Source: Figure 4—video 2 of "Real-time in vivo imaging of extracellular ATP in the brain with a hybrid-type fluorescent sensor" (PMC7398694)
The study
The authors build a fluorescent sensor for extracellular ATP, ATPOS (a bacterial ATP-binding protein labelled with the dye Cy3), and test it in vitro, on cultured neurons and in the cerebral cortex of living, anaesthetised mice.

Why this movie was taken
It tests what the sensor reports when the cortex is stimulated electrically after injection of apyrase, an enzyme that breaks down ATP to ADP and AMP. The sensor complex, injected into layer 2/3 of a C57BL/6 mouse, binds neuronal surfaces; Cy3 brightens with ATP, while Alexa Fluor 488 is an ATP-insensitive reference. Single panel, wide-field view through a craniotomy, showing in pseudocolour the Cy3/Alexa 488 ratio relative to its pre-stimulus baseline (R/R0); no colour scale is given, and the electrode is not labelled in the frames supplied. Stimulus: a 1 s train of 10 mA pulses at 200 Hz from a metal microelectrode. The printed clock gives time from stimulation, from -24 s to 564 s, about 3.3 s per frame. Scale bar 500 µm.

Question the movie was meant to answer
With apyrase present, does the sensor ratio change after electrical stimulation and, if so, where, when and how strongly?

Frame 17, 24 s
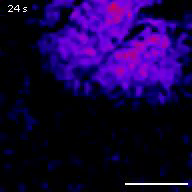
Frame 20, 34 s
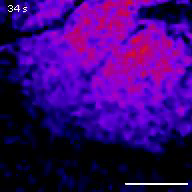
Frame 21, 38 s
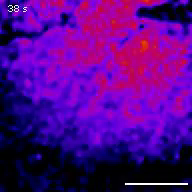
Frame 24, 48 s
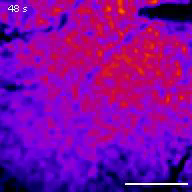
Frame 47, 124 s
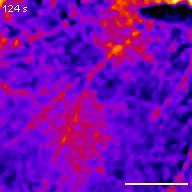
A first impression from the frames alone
Peak and fall look nearly synchronous although arrival was staggered by more than 30 s. Seen: the core responds by about 14 s and the far margin only by about 48 s. Yet both are still high at 72-88 s, and both have fallen sharply by 104 s. If each cell patch released ATP for a fixed time after the front reached it, the fall should sweep outward in arrival order. Inference: something shared across the field may end the signal. Candidates are a vascular or metabolic change after the depolarisation, an optical haemodynamic step, or field-wide pH change. The notes say only that recovery does not retrace the wave; they do not compare onset with peak.

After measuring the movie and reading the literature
ATP wave spreads outward but fades without retracing
In two of two mouse-cortex recordings an ATP-sensor signal spread outward over about 30 seconds but did not fade in that order; it faded in patches that did not follow the order of arrival, for a reason the movies cannot show.

The cause could not be tested: the movies hold only the ratio, not the Cy3 and Alexa channels, blood volume or field potential. What follows is timing, from two of two available recordings.

When mouse cortex is shocked, a wave resembling spreading depression runs outward and the ATP sensor brightens behind it. The first reader noticed that the signal seemed to end everywhere together although it had begun at different times. I converted the colours back to ratio values and timed every region.

The rise is an ordered wave. With apyrase, 121 regions start between 18 and 50 s, later with distance at 25.6 s/mm, about 2.3 mm/min. The fall is not ordered that way. Between the earliest and latest quarters, 24 s apart at onset, the fall differs by 7 s. Its slope on arrival is 0.21 (CI -0.09 to 0.56), or 0.14 with vessels masked. Artificial waves of fixed local duration gave about 0.9, so the method would have seen a retracing fall.

But 'synchronous' overstates it. Fall times spread over about 30 s, as widely as arrivals, far beyond measurement noise (1.5 s), in patches: right side and upper left first, core and a lower-middle fan last. Peak time keeps a weak arrival order (slope 0.36), and late regions peak lower. So the end is largely uncoupled from arrival, without one switch acting on the whole field.

The recording without apyrase also fails to retrace; there the early side tends to fade last (slope -0.36 to -0.64). That is reversal, not synchrony.

My inference is that the wavefront starts the signal and regional recovery or optics ends it. Vessels turn brighter than their surroundings near the time the tissue falls, and nearby tissue falls later. This fits vascular or metabolic recovery, but equally haemoglobin altering the ratio, a known problem, and vessels were chosen by late brightness. Apyrase roughly halves the signal, so it is not all optical. Field-wide pH is unlikely, since the sensor is reported pH-insensitive; sensor kinetics are too fast.

The paper already plots the essential fact. Figure 4C shows three sites rising in sequence, then peaking and falling almost on top of one another, without apyrase. The text discusses only the outward spread. The patchy fall, its reversal and regional apyrase timing are not shown. The nearest other papers opened treat site-dependent electrical duration or blood volume.

Verdict: real but loosely worded, its core already plotted in the source, cause not identified.

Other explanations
1. Fixed local duration after arrival (retracing fall). Against: synthetic test and slopes, 11-16 naive SE from 1. Blocks are spatially correlated, so those SE are too small; block-bootstrap upper limits are 0.56 or below for the fall. Likelihood 0.03.
2. Haemoglobin change distorting the Cy3/Alexa ratio (555/490 nm excitation). For: sign-changing vessel contrast and vessel-shaped late residue; haemodynamic occlusion is documented (PMC12119086); single-channel two-photon Cy3 in the paper already dims behind the front by 18 s, unlike the wide-field plateau. Against: apyrase roughly halves the group amplitude, so much of the signal is ATP. Shaping of the fall 0.4; the whole effect 0.15. Cannot be tested without raw channels.
3. Field-wide pH. Against: ATPOS is reported pH-insensitive; the fall is patchy. 0.05.
4. Slow sensor or saturation. Decay rate 2.0 s^-1 in vitro is too fast. High affinity (Kd ~150 nM) could flatten the no-apyrase plateau, but would not by itself make late sites catch up. 0.1 as a contributor.
5. Whole-field event (blood pressure, anaesthesia, lamp, bleaching). For: the fall begins ~85-100 s after the stimulus in both. Against: no step, ~30 s spread. 0.07.
6. Sensor loading, scatter or blur. Each block was normalised to its own peak; the same optics kept the front sharp. 0.05.
7. Varying local duration by cortical site (tissue differences), with no shared signal at all. Fits the patches as well as regional recovery does; not separable here.

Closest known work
Nearest: PMC7398694 (source; opened). Figure 4C plots the same staggered rise with overlying fall, without apyrase; not discussed. Left as new here: per-region fall timing with apyrase, its patchiness, and the reversal without apyrase.
PMC8047013 (opened in passages): cortex-wide Ca2+ imaging of spreading depolarisation in mice, wave duration ~49-51 s, slow K+ normalisation 2 mm from the origin; the passages read do not map end against arrival.
PMC9045477 (opened in passages): notes that experiments have found DC-shift duration to differ between sites, while its uniform model gives little spatial variation; same general issue, no ATP.
PMC8752088 (opened in passages): mouse CSD gives constriction, rebound, sustained low blood volume; supports a vascular rival, no ATP.
PMC12119086 (opened in passages): haemodynamic occlusion in wide-field and two-photon fluorescence; supports the optical rival.
PMC7393358 (opened by keyword, no match; abstract only): heterogeneous CSD propagation shaped partly by vessels; not recovery.
In ten searches I found no paper mapping ATP fall against arrival; the index covers open papers only.

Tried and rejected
Exact synchrony: rejected, fall SD 10 s against noise 1.5 s. Retracing outward fall: rejected with a synthetic positive control. Vessel pixels as sole cause: rejected, result persists with vessels masked. A single plane-wave recovery front: weak (plane R² 0.17 main, 0.44 no apyrase). Splice or global step: none in frame differences. Display saturation: negligible. The puff movie cannot discriminate: rings fall together over a small static spot; the vehicle movie shows only a noisy drift. Steepest-fall time was noisy and bimodal in the no-apyrase movie, so threshold crossings were used. Not possible: raw channels, blood volume, DC potential, an ATP-insensitive sensor, and repeat apyrase recordings.

